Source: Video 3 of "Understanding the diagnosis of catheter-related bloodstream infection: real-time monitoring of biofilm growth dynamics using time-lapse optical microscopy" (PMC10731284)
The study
The authors grow biofilms of five microbes that often infect catheters (one yeast, four bacteria) on small silicon disks coated with poly-L-lysine, film them live, and compare biofilm thickness and cell dispersal between species.

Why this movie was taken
It is one of a set of time-lapse movies. The file has no descriptive caption; from the file order it is probably methicillin-resistant Staphylococcus epidermidis ATCC35984, but this is not certain. The cells are unlabelled and seen in transmitted light (grey), with a 63x glycerol objective, in a glass-bottom chamber at 37 °C. Single panel. Before filming, cells were shaken with the disk for 1 h to let them attach. Bacteria were recorded at 1 frame per minute for up to 17 h; the movie has 200 frames, no printed clock, and it is not stated which part of the recording they cover. Scale bar 15 µm.

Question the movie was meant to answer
How do the cells on the disk and in the surrounding medium behave over time, and does the biofilm change in size, shape or cell content?

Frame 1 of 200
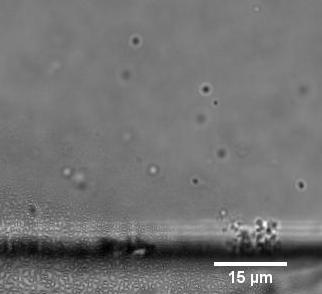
The system is a young bacterial biofilm on a poly-L-lysine-coated silicon disk, seen edge-on so that growth into the medium shows as height above the surface. The species is probably Staphylococcus epidermidis ATCC35984, and the round cells, roughly 1 µm across, fit a staphylococcus. In such bacteria, the positively charged coating helps the negatively charged cell wall stick. Surface adhesins then strengthen the hold, and known work on this strain shows that it makes the polysaccharide PIA, which glues dividing daughters into clusters. Phenol-soluble modulins, small surfactant peptides, can later loosen cells from the mass. The movie tests the balance between division, recruitment from the medium and loss.

At this point colonisation is patchy. One microcolony, about 10 µm wide and several cells high, stands on the disk edge, with a few cells at its margin, while the neighbouring edge carries no clearly resolved cells. A clump this size could have arrived as an aggregate or grown from attached founders; one frame cannot tell. About a dozen or more cells, mostly single, are suspended in the medium, dark or bright according to their depth of focus. Staphylococci lack flagella, so these cells should move only by Brownian motion, settling and flow. Matrix is not visible without a label.

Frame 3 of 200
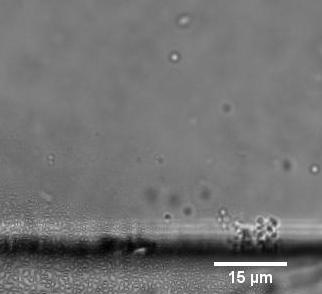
The microcolony is holding its cells while the medium around it turns over completely. Its attached cocci keep nearly the same arrangement and height across these frames, so the cell-to-cell and cell-to-surface bonds resist thermal jostling. None of the suspended cells can be matched from one frame to the next. A free 1 µm coccus should diffuse roughly 10 µm in a minute, enough to leave the thin focal plane, so Brownian motion with some drift would explain this without motility. Some suspended cells appear as pairs, probably daughters that have not yet separated.

At the colony's flank, a loose outlying group now shows three or four distinct cells where one or two were clear before. A captured cell or a pivoting, loosely tethered group is likelier than division, given the short interval. Another cell appeared beside the opposite flank and was gone by the next frame, suggesting that coming close to the surface does not guarantee attachment. Net growth is not yet evident.

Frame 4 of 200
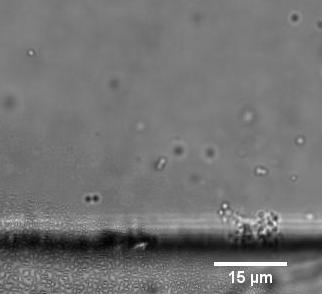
The microcolony keeps its cells through another interval, and the loose group at its flank now looks anchored rather than passing. The same four cocci keep nearly the same spacing and place beside the colony while every suspended cell has been replaced, so something must hold them against diffusion. Contact with the colony or disk, or PIA strands too faint to see here, could do this. Their sharper outlines probably reflect a small change in focus. This persistence favours a tethered cluster over chance neighbours, but does not show whether it was captured or grew there.

In the medium, at least three doublets are now clear among the single cells. Staphylococcal daughters often stay joined after the septum forms, until wall hydrolases split them, so the doublets suggest that suspended cells are dividing too, although sticking after a collision would look the same. One cell lies close to the disk beyond the colony's other flank, not yet shown to be attached. The colony has not measurably grown.

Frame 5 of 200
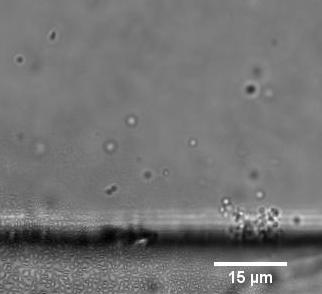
The microcolony still holds its cells, and neither division nor loss is resolved over this interval. Colony and disk edge shift together by under 1 µm, a drift of the view rather than growth. The four outlying cocci shift with them and keep their spacing, further support for a tether. Cells in the flank nearest this group change contrast, which could reflect slight pivoting or focus change; their number cannot be read reliably.

Beyond the opposite flank, the cell near the disk is no longer in the same place. A coccus now sits closer to the colony at a different focal depth, so either the earlier cell was unattached and moved, or another replaced it. A second cell hovers a few micrometres above the colony. Such encounters supply possible recruits, but neither cell has visibly bound. The suspended population has again been replaced, and still includes at least two joined pairs or short clusters.

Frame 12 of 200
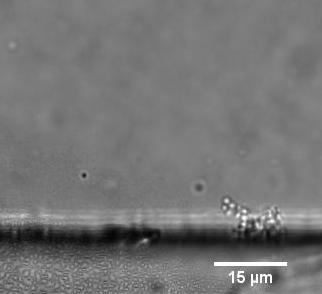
The colony is holding its cells while the surrounding medium thins out. The cocci at its flank no longer look like a separate group: sharper cells now fill most of the gap, forming a short arm that joins them to the main mass. This favours anchoring through cell-to-cell contacts, probably reinforced by adhesins or PIA. The arm emerges as many colony cells turn from dark to bright, so a focus change probably revealed existing cells. Seven minutes, if the movie keeps the one-minute interval, is also short for a staphylococcal division cycle.

Suspended cells fall unevenly from about a dozen to three or four. Settling out of the focal plane is likely, although drift or chance could contribute. Recruitment cannot explain the loss, because the colony gains no comparable number of cells. The cocci hovering above and beside it leave, and another near the arm's tip is gone a frame later, so close approach still rarely leads to capture.

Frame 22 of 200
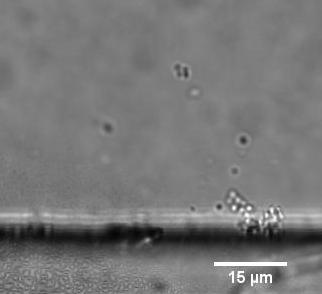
The microcolony is holding together while its flanking arm swings outward. The arm's tip rises gradually by about 1 µm relative to the disk and leans a little over half a micrometre toward the main mass, while the opposite lobe barely moves. Its half-dozen resolved cocci move as a connected group, which points to a flexible anchor at the base and firm bonds between cells. Division or rearrangement at the base could be pushing it up, but thermal pivoting is also possible, and no septation or clear gain in cell number is resolved. The added height is therefore mostly reorientation, not demonstrated growth.

Suspended cells rebound to a dozen or more, become scarce again, then return with multicellular clumps, including a compact group of about four now in focus. This corrects my earlier reading of a thinning medium: drift or uneven mixing explains these swings better than settling alone. Such clumps, whether shed from elsewhere or formed by incomplete daughter separation, could seed new colonies. Two cocci now lie near the arm, but attachment is not yet shown.

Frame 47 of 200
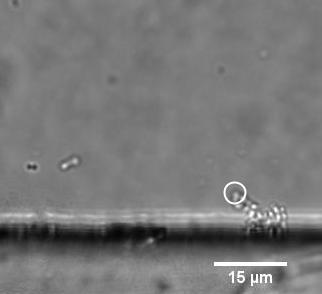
The colony keeps its flanking arm, including the tip, while the arm swings on a flexible base. It tilts more upright near frame 30, its tip about 1 µm higher than at frame 22, and then leans back, so its earlier rise is better explained by pivoting than by growth pushing from below. From frame 44 the authors circle the tip. The bright coccus inside the circle sits where the tip coccus sat at frame 42, and the circle's outline runs across its neighbours, so the seemingly sparser tip is not evidence of loss. The tip's outermost body looks elongated around frames 40 to 42, which suggests two cocci partly overlapping in depth; a dark coccus in another plane crosses it at frame 43.

End cells like these are the likeliest to be shed, because they have the fewest neighbours to hold them against thermal jostling or drift. Phenol-soluble modulins or wall hydrolases could weaken such contacts, though neither is visible here. A doublet and a longer short cluster float elsewhere in the medium and cannot be traced to the arm.

The two cocci beside the arm at frame 22 left without attaching. The opposite lobe keeps its height, and no clear gain in cell number is resolved despite some 25 minutes, if the one-minute interval holds.

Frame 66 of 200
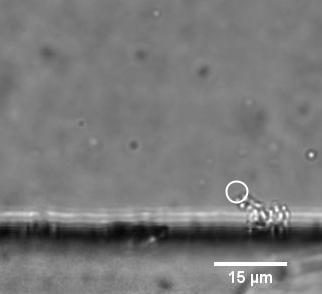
The colony loses a single coccus from the tip of its arm, the first convincing dispersal event. At frame 57, without the authors' circle, the tip shows the same joined cocci as at frame 42. By frame 61 the outermost coccus is sharp and bright, with a partner just below it at the circle's lower edge. At frame 62 the outermost coccus is gone, while its partner and the other visible arm cells stay exactly where they were, and the place remains empty through frame 66.

A swing of the arm or a change of focus should have moved or blurred the neighbours too, so detachment is the best explanation. It takes no more than one frame interval, about a minute if the stated rate holds. Such an end cell has few neighbours, so thermal jostling or weak drift may be enough to break its last contacts, perhaps helped by a wall hydrolase completing daughter separation or by phenol-soluble modulins; in other work on this species, higher modulin expression goes with greater dispersal (PMC9358717). The departing cell cannot be followed, because a free coccus leaves the focal plane within a frame.

Other cocci pass close to the arm at frames 53 to 61 and are not seen to join it. The main lobes keep their height, so division has not produced resolvable growth; loss of daughters from the edge would help hide it.

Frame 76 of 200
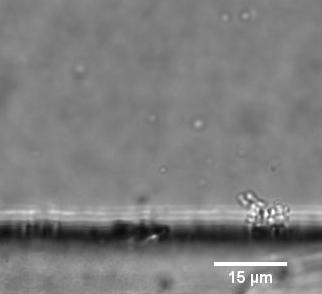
The colony now holds a three-celled arm tip, which fits the loss of one coccus at frame 62. Once the circle is gone, from frame 67, three cocci are clear at the tip and stay joined through frame 76. They are the ones that lay under or beside the circle's outline, including the lost cell's partner. The place the fourth occupied, just beyond them, stays empty, so it has not simply swung out of focus and back.

The remaining tip cells are held well enough to resist the same jostling. The arm swings little now, by roughly half a micrometre toward the main lobe. Its base contacts may have stiffened, perhaps through added PIA, or the jostling may simply be weaker. At frame 76 two tip cocci blend into one elongated shape, more likely a slight turn or focus change than division.

Cells continue to visit without visible capture: one beside the far lobe at frame 68, a doublet above it at frame 69, and one near the bare disk at frame 74. Neither lobe gains height, so growth is probably slow or delayed, though this interval is short.

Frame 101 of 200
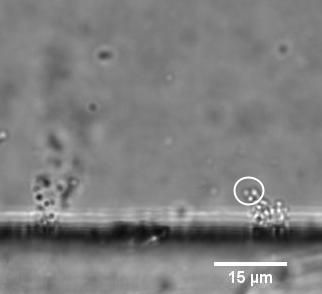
The disk gains biomass by the arrival of a ready-made aggregate rather than by division. Nothing of it is there through frame 96. At frame 97 a loose, branched cluster of 20 or more cocci hangs above the previously bare disk, and by frame 98 it has come down about 5 µm and its lowest cells overlap the edge. That is far too fast for growth. Its cells blur with depth, which suggests a flexible three-dimensional clump, probably held by PIA or unseparated daughter walls and carried by drift or settling. It then stops: its outline hardly changes from frame 98 to 101, although a clump still adrift should keep moving as it did a minute before. Contact has therefore probably become attachment within one frame interval. The clump may have been shed from another biofilm, since biofilms can slough aggregates that seed new sites (PMC4807362), but its source is out of view.

The original colony keeps its height. Three cocci persist at the arm's tip, now circled again, but look more separate from one another at frame 101, the outermost being the faintest. Contacts may be loosening, although many colony cells brighten too, so a focus change could explain this. No departure is seen.

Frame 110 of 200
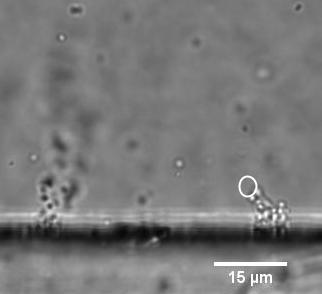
The colony may have lost another coccus from its arm, while the new aggregate behaves as an attached body. Of the three cocci at the arm's tip, the outermost is present but faint to frame 105 and then absent at frame 106, while its lower neighbour, still visible at the circle's edge, keeps its place. It remains missing through frame 110. In the next interval, by frame 107, the arm tips upward by just under 1 µm. The authors circle this cell as they did the one released at frame 62. Detachment is plausible, since an end cell has few bonds and surfactant peptides or wall hydrolases could weaken them further. Here the cell was already blurred before it went, however, so a turn that carries it behind its neighbours is harder to exclude, and no departing cell can be followed.

The aggregate leans by up to about 1 µm toward the colony and one of its chains changes outline, yet its foot stays at the disk while suspended cells are replaced around it, which favours anchorage over continued drift. Neither structure clearly grows, so the disk has gained far more cells by aggregate capture than it has lost from the arm.

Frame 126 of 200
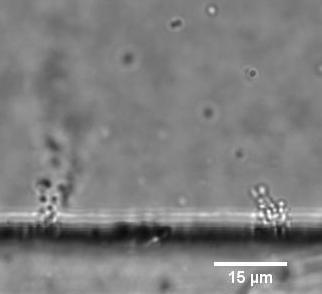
The aggregate is now behaving as an anchored but flexible structure. Its foot stays on the disk while the cells above lean away from the colony, by about 0.6 µm low down and about 1.5 µm higher up, undoing its earlier lean, as expected if a few basal bonds hold and the looser chains above bend with Brownian jostling or weak flow. Its outer chains change outline abruptly at frame 119 and again at 123, and largely recover within one to three frames, so this is flexing rather than shedding. Extra dark cells beside the upper chain at frames 115 and 118 do not persist, and probably passed by or rotated briefly into focus.

The original colony's arm moves little, its tip by about half a micrometre. With the circle gone, two tip cocci are clear at frames 112 to 114. From frame 115 the lower one becomes an elongated, fainter body about two cells long, and at times shows two peaks. A cell hidden behind it may have turned into view, possibly the one missing since frame 106, which weakens the case for that loss; a newly visible daughter or a captured cell are other possibilities.

Suspended cells, including doublets, are more numerous in focus than before the aggregate arrived, yet neither attached structure clearly gains mass. Attachment and mechanical flexing still dominate over visible growth.

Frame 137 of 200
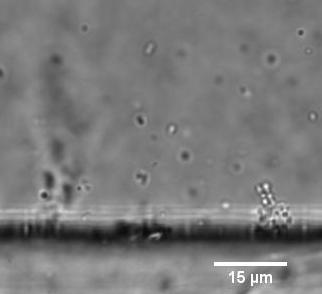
The captured aggregate is rearranging at its foot, possibly shedding cells there, but it stays on the disk. About half a dozen cocci are distinct near its base through frame 128. At frame 129 its chains splay, with more of their cells showing as separate dark bodies, and by frame 130 several basal cells have vanished or merged into fewer, blurrier shapes, while the original colony looks almost unchanged, so focus drift alone is a poor explanation. The two-step change suggests that the clump pivoted in depth around a few basal bonds, although some cells could have detached; none is seen leaving. The upper chains persist at the same place, so some anchorage must remain.

The slower fading of the foot afterwards is less informative, because the colony's far lobe also changes contrast around frame 133. A sharp coccus appears against the blurred foot at frame 137, probably a visitor in a different plane, and a few small cells float beside it.

The colony's arm leans roughly 0.7 to 1 µm further toward the main lobe. The elongated body at its tip resolves into two separate cocci by frame 132, so the tip holds three cells again beside a bright neighbour pair of columns below. Either the coccus missing since frame 106 had only turned out of view, or a daughter or captured cell has taken its place; the loss there can no longer be counted. Neither structure visibly grows.

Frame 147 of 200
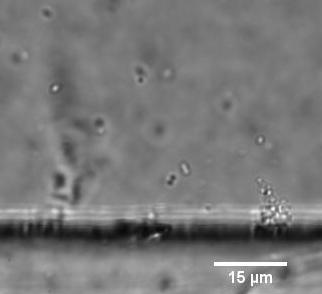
The captured aggregate is now shifting as a body, not only bending at the top. Its out-of-focus cell masses move steadily about 2 to 2.5 µm toward the original colony, only slightly more at mid-height than low down, while the disk stays still. That suggests its basal bonds are pivoting, stretching or breaking and re-forming under weak flow or jostling, with firmer cell-to-cell cohesion keeping the clump together. A short bar of cells becomes clearer near the foot from frame 142, probably through rotation. The sharp coccus and small cells there at frame 137 are gone by 139, confirming them as visitors.

The colony's arm keeps its bright joined pairs to frame 143, loses them over the next three frames and looks thinner and finer by 147. The main lobe turns grainier too, so tilt or refocusing explains this at least as well as shedding, and no departing cell is seen.

Doublets pass the aggregate without visible capture, and neither structure clearly grows.

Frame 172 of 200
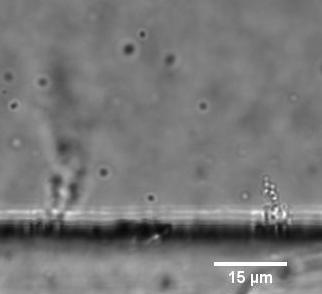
The original colony holds its arm upright but may be thinning at its base. Its arm cocci are again bright and joined from frame 155 and number about half a dozen at frame 172, so the thin arm at frame 147 reflected tilt or focus, not shedding. Over the interval the arm's tip swings about 1 µm toward the main lobe. The lobe then appears narrower and sparser, with most of the change between frames 168 and 172. Cells could have detached where bonds were weak, but rotation of the mass would also hide them, and no departure is seen.

The captured aggregate recoils: its masses shift back by roughly 0.5 to 1 µm by frame 164, then largely hold. Reversal suggests bonds that stretch and relax rather than progressive release. The bar at its foot fades as other basal cells become visible, consistent with turning.

A coccus overlying the aggregate and a cluster of three or four cells beside it both disappear without visible capture. Neither structure shows growth.

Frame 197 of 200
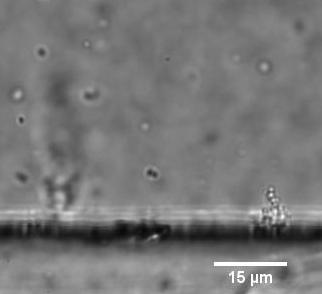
The original colony has folded or shortened its arm, while its main lobe proves more complete than it looked. The arm tip drops about 2 µm between frames 172 and 176, then stays near that height through 197. Over the same step the lobe refills with sharply resolved cocci, so the thinning I suspected at frame 172 was probably rotation or focus, not detachment. The arm may have collapsed onto the lobe when a weak contact gave way, although loss of end cells would also shorten it, and none is seen leaving.

The captured aggregate stays on the disk, but its two branches become linked by a dark bridge by frame 193, probably as the clump turns. A coccus overlying one branch at 189 is no longer distinct by 193, so capture is unproven.

Doublets still pass, yet neither structure clearly grows. If frames are one minute apart, over three hours without resolvable expansion suggests slow division or offsetting loss.

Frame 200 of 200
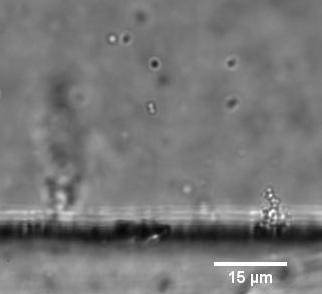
The two attached masses end the movie held in place but still flexible, while the suspended cells beside them are exchanged in every frame. The captured aggregate keeps its foot and both branches. One branch thickens at frame 198 and recovers by 199, so a passing cell or brief turn is likelier than capture. The original colony's arm keeps its shortened height, and its tip cocci spread slightly by frame 200, probably by pivoting, since one or two minutes is too short for division to explain it.

In the last frame, a blurred body appears at the bare disk between the two masses, with a coccus just above it. Either could be a new recruit, but earlier visitors usually left, and no later frame tests attachment.

Doublets remain in the medium, consistent with suspended cells dividing. Overall, capture of one ready-made aggregate is the only clear gain in biomass. The clearest loss is the single coccus that left the arm's tip between frames 61 and 62; the second disappearance, at frame 106, stays ambiguous. Slow growth could be hidden by cells turning in depth.

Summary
A sparse biofilm of probable *S. epidermidis* keeps nearly all its cells through cell-to-cell and cell-to-disk bonds, while non-motile suspended cells pass by Brownian motion and drift. Times are frame numbers; at the assumed one frame per minute, the movie spans about 3.3 hours. The founding microcolony, about 10 µm wide at frame 1, shows an outward-leaning arm by frame 12. The arm swings as a connected unit, stands nearly upright by frame 137, and shortens or folds between frames 172 and 176. It releases one tip coccus between frames 61 and 62. Another tip coccus vanishes at frame 106, but the tip shows three cells again by 132, so that loss is uncertain.

The main gain comes from outside: a branched aggregate absent through frame 96 hangs above bare disk at 97, is on the edge by 98 and stays to frame 200, bending, turning and recoiling. PIA, known from work on this strain, probably supplies the elastic cohesion, but no matrix is visible. Suspended cells in focus vary widely: roughly twice as many at frames 110–160 as at 20–100, then fewer near 180–190. Doublets suggest division there. Neither attached mass shows resolvable growth.

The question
Partly answered. Attached cells remain as cohesive, flexible clusters, while suspended cells are replaced between frames and rarely stay after approaching the disk (frames 3–5, 68–76). Biofilm shape changes clearly as the arm reorients (frames 12, 76, 137, 200) and the aggregate flexes (110–164). Attached cell content rises in one step, by aggregate arrival (96–98). Dispersal is seen once as a single-cell loss: the outermost tip coccus disappears between frames 61 and 62 while its visible neighbours stay put, and the space stays empty afterwards. The apparent sparser tip at frame 47 was only the drawn circle. Growth by division is not shown. Cells turning through a single focal plane could hide modest gains or losses, and one movie cannot compare species.

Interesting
1. The colony's arm moves as if hinged, becoming more upright between frames 76 and 137, with a small jump at 106–107. This could reflect elastic matrix, basal division or weak flow. I am confident of the movement but not its cause. Dispersin B, which degrades PIA, a PIA-deficient mutant, killed cells and flow-tracking beads would separate these.

2. One aggregate of 20 or more cells lands within a single frame interval and adds far more biomass than the one clear loss removes, suggesting that shed clumps spread colonisation efficiently; other work also argues that aggregates often seed biofilms (PMC4807362). I am confident it arrived ready-made and stayed, but it is a single event. Mixing differently labelled strains, then comparing aggregated with dispersed inocula, would measure its importance.

3. Attached masses show no clear growth while doublets persist in the medium and a tip cell is shed. Attached cells may divide slowly, lag, or lose daughters as fast as they form. I hold this weakly, since doublets may be collisions, only one clear loss is seen and the frame interval is uncertain. Z-stacks with a constitutive fluorescent protein and pulse-labelled new cell wall would count divisions and departures directly.

